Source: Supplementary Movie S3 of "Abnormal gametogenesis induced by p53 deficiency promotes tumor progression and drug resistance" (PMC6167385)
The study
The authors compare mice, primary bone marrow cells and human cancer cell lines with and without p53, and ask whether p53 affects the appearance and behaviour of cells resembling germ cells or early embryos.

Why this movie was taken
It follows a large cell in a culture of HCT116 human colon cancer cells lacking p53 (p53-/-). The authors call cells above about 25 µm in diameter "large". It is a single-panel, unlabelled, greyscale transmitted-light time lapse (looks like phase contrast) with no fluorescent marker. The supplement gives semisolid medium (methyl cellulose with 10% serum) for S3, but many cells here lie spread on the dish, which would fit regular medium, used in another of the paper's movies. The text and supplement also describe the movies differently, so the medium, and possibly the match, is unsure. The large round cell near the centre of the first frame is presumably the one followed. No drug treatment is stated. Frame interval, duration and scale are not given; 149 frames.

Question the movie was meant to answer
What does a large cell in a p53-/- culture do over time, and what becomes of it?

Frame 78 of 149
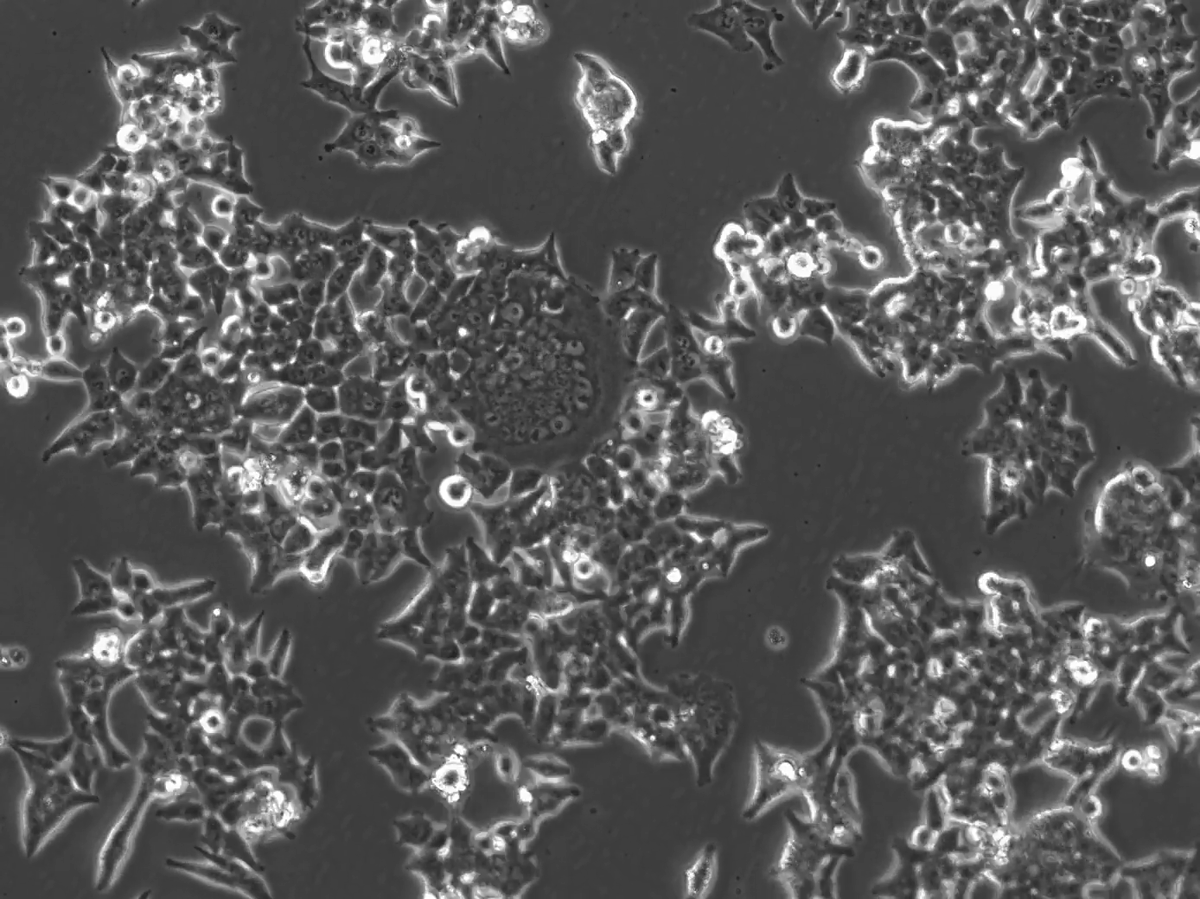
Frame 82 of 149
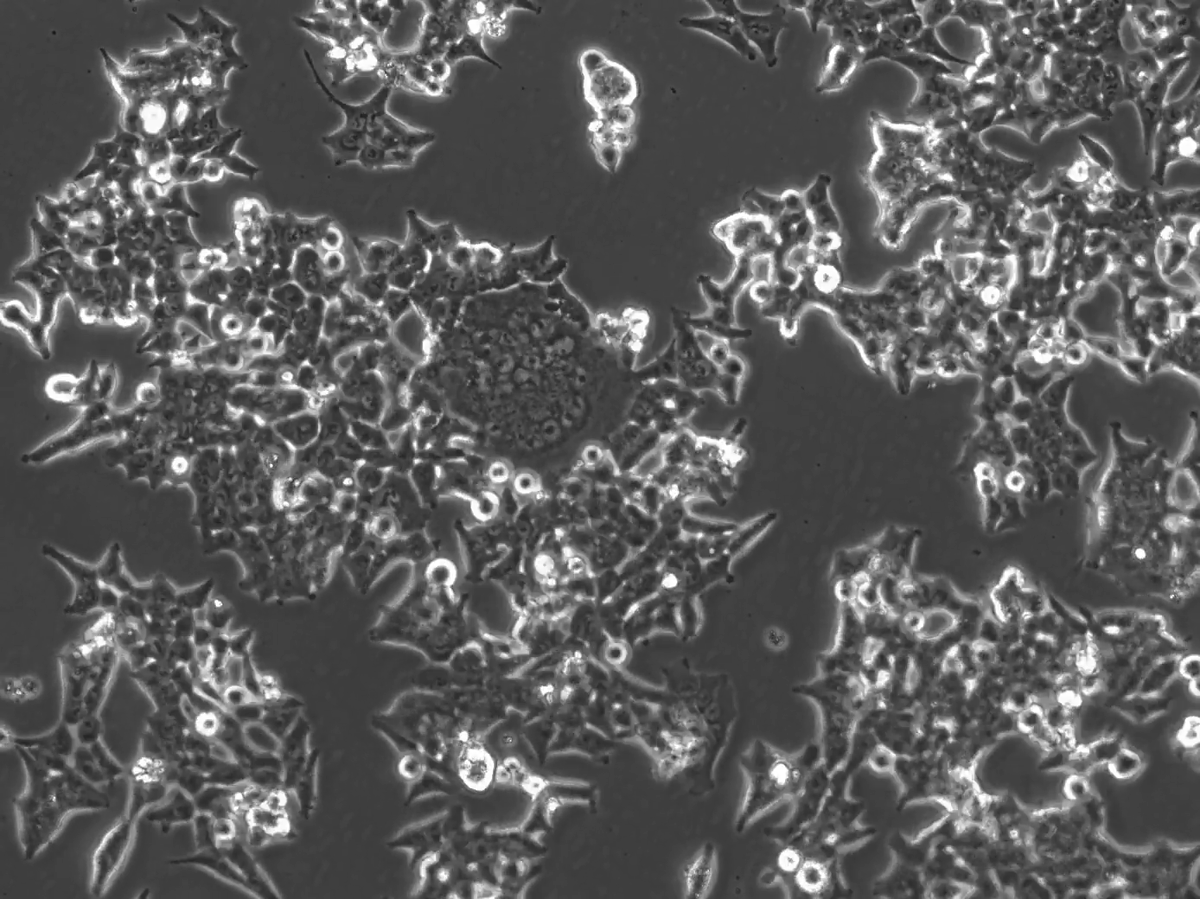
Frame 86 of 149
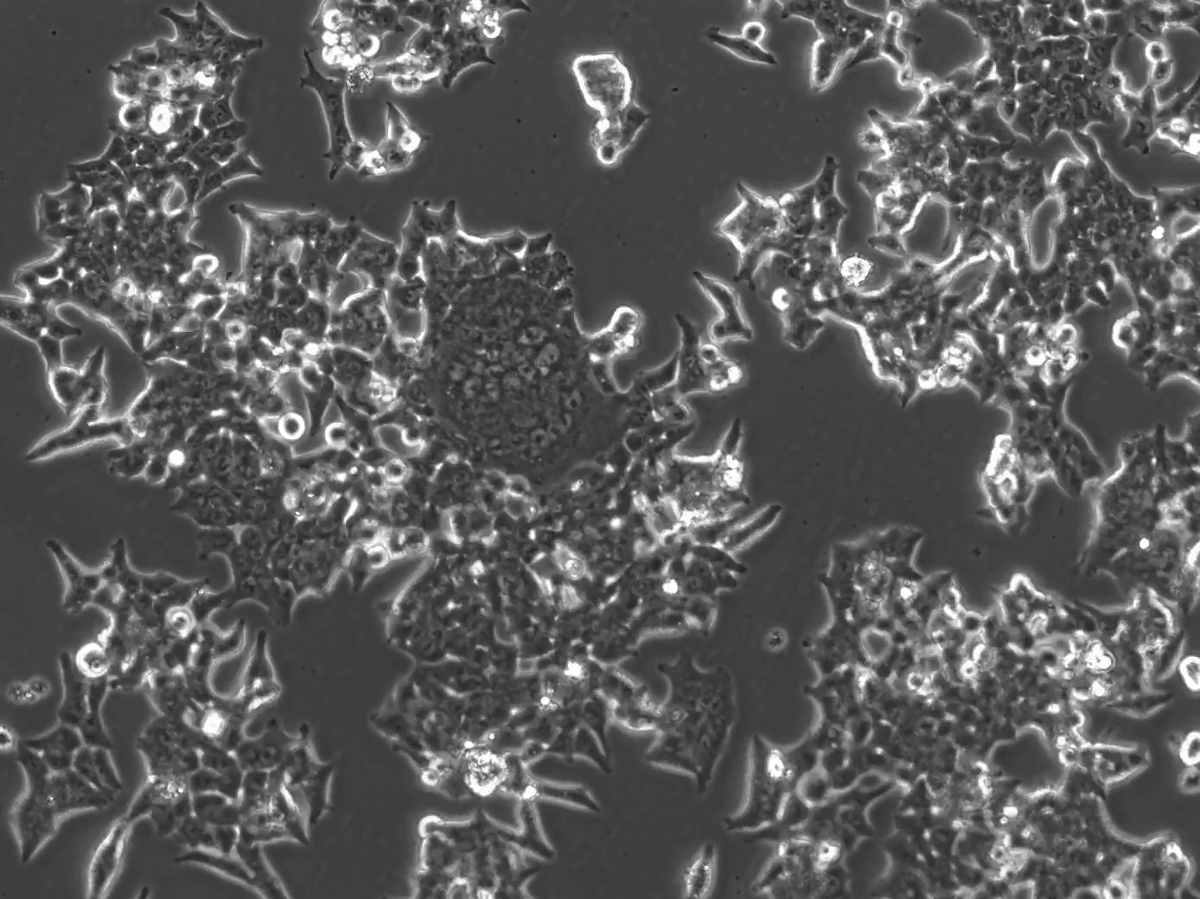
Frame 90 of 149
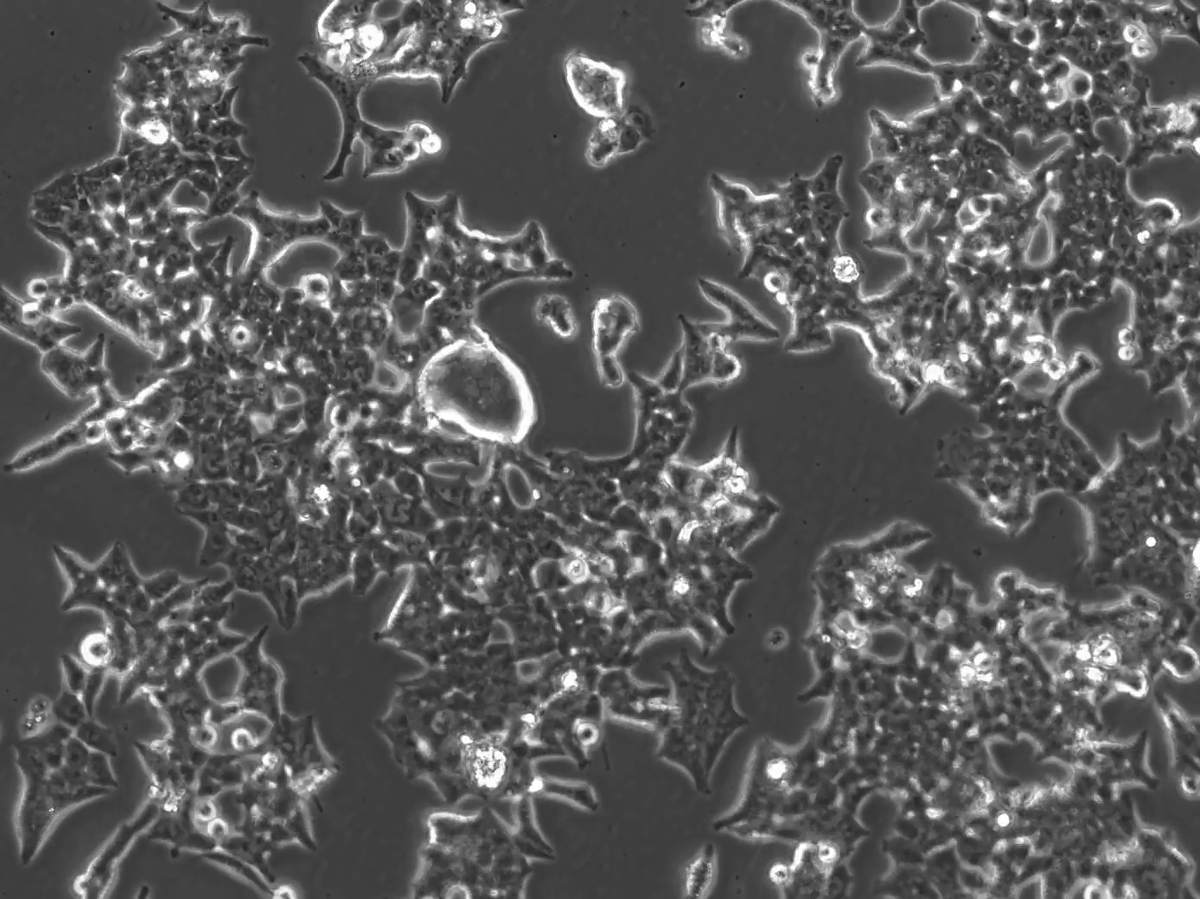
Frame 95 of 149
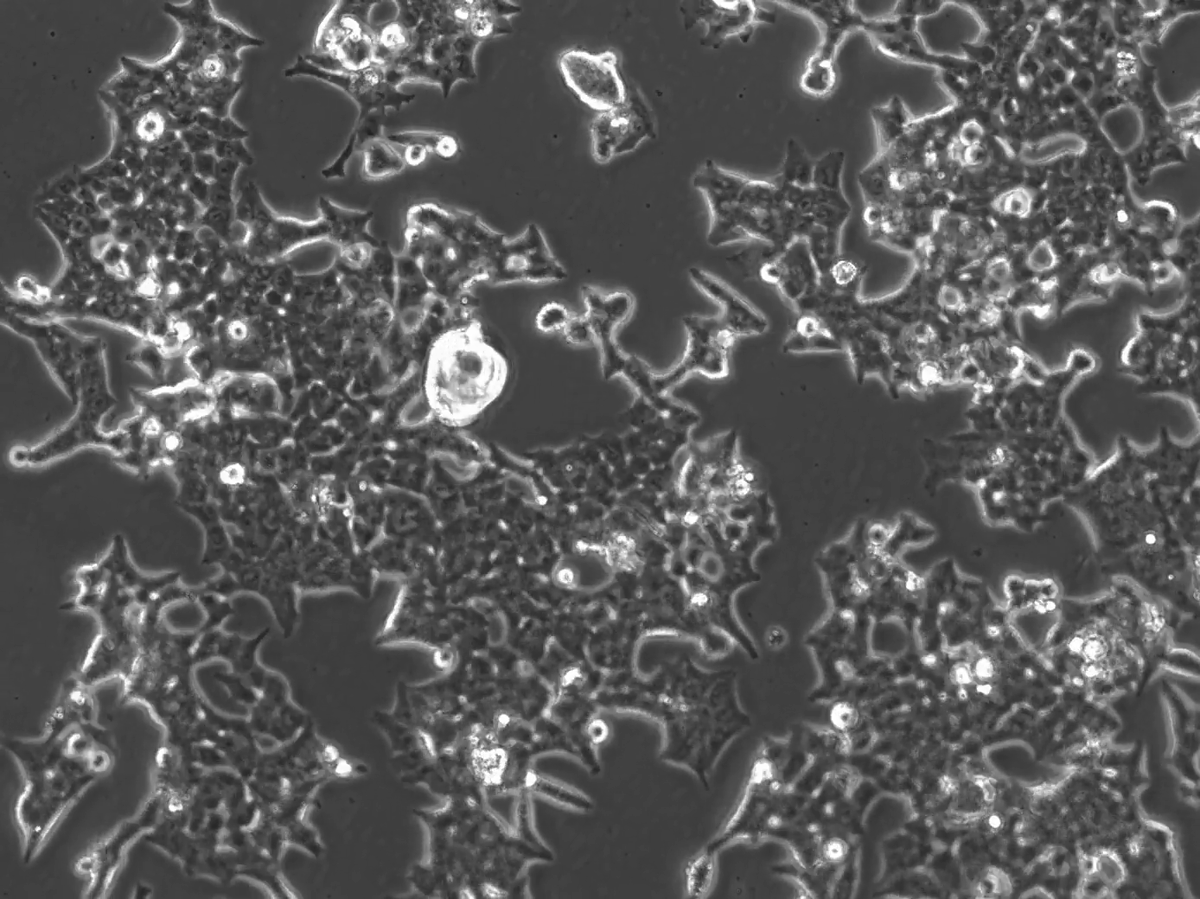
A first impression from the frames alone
Many nucleus-like rings vanish within one frame, before the cell rounds. Seen: rings with central dots are visible to 87, absent across the territory at 88, and the sheet retracts as one body at 89-90 while neighbours keep their detail. Established: nuclei sharing cytoplasm often enter mitosis nearly together. Inference: synchronous envelope breakdown and nucleolar disassembly. It also argues that nuclei on both sides of the vanished border shared cytoplasm by then. The frame interval is unknown, so a fast wave could look simultaneous.

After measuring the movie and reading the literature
Giant cell's many nuclei vanish together before rounding
In one giant cancer cell, dozens of nucleus-like rings fade between two consecutive pictures, just as the cell begins to pull in and round up; this fits many nuclei entering division together, but it was seen once, without markers, at an unknown and probably slow frame rate.

This is one event in one cell, without markers and with an unknown frame interval. At the only other rounding where it could be tested, the ring loss did not occur (1 of 2).

What is seen. By frame 87 the giant is a flat sheet holding dozens of pale rings with dark central dots, like nuclei with nucleoli. In frame 88 they are gone; at 89 the sheet pulls in, and by 91 it is a bright ball. Fine texture in a fixed interior mask was 9.3-10.8 from 76 to 87 and fell to 3.6 at 88, in all four quadrants. The rings were not shifted: matching fell to 0.45 while controls stayed at 0.81. Stage, focus and neighbours were stable, and a faint sheet was still present.

Two corrections. The sheet's edge has already moved at 88, so the loss coincides with first retraction and precedes only the halo. And 'whole territory' is too wide: the measured area lies mostly on one side of the vanished border, and only a narrow strip on the other side could be measured, which also fell.

What is inferred. Mitotic entry of a polykaryon is the best reading, about 68%: nucleoli and nuclear outlines go, the cell rounds for about eight frames and becomes lobed. An optical change as the sheet begins to lift is the chief rival; there is no halo, and dots stayed visible during the retraction at 32-33, but that is a single comparison. Death is possible: material scatters at 97 and a blob-covered ball appears at 137-140, which may be blebbing. No clear set of daughter nuclei follows.

Synchrony means only within one frame. Most bright round objects last one frame, so a frame may cover much of a mitosis and a wave would be missed. Shared cytoplasm across the old border is plausible but no more.

The other two movies hold no flat giant. The supplement mentions round-flat switching, and Supplementary Fig. S3e shows condensed chromosomes in fixed large cells, read as meiotic; neither reports this event. PMC9957731 already shows joint envelope breakdown in a merged giant cancer cell with markers. Only the larger number of nuclei in this line is left as new, and it is unproven.

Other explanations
(a) Optical change during early detachment, nuclei intact: about 17%. For: edges already moving at 88. Against: no halo, brightness near flat lamella, low texture throughout the interior, and dots stayed visible during the retraction at 32-33; but that one comparison is with a smaller, more granular cell. No lamin test is possible. (b) Death or osmotic collapse: about 12%. For: debris-like spread at 97 and blob-covered ball at 137-140. Against: eight frames of orderly rounding, lobing, later re-spreading, though cell identity after 97 is not certain. (c) Nuclei or overlying cells moved away, leaving bare lamella: about 3%. The patch at 52-54 looks like this, with rings shrinking over 2-3 frames and no rounding. Against: no gradual shrinkage here, no match within 15 px, all quadrants in one step. (d) Global focus, compression or splice artefact: excluded.

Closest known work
Nearest: PMC9957731 (passages opened). Ovarian polyploid giant cancer cells with membrane and H2B reporters: daughters internalised by a neighbouring giant; then 'following the nuclear envelope breakdown, all nuclei were synchronized at prometaphase', followed by repeated multipolar endomitosis lasting up to 7 h. Same: joint envelope breakdown in one multinucleate cancer cell after merging. Different: few nuclei, ovarian organoids, real markers; here dozens of rings in one p53-/- HCT116 cell, no marker. Left as new: only the large number of nuclei and this cell line, both unproven for synchrony. PMC5177773 (passages opened): giant cell cycle with endomitosis after paclitaxel; joint loss of dozens of nuclei not in the passages read. PMC6721694 (passages opened): multipolar divisions of fused or multinucleate cells after heat; synchrony not addressed in the passages read. PMC13267767 (abstract only): live imaging of HCT116 lineages after genome doubling. PMC3208627 (abstract only): p53 loss raises multipolar mitosis in tetraploid cells. Rao and Johnson cell-fusion work is recalled, not found.

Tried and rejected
First boxes lay partly outside the giant, replaced by a polygon mask. Recurrence at each rounding: failed at 32-34, untestable at 137. Spatial wave: none resolved at this interval. Two-sided loss across the former border: only a narrow strip could be measured, so the claim was narrowed. Patch at 53-54 as an earlier instance: rejected, rings shrink gradually and the sheet does not round. Boxes called lamella at 87-88 and bare freed area are crossed by moving borders and not used. The round-object count does not separate mitotic from dead cells.

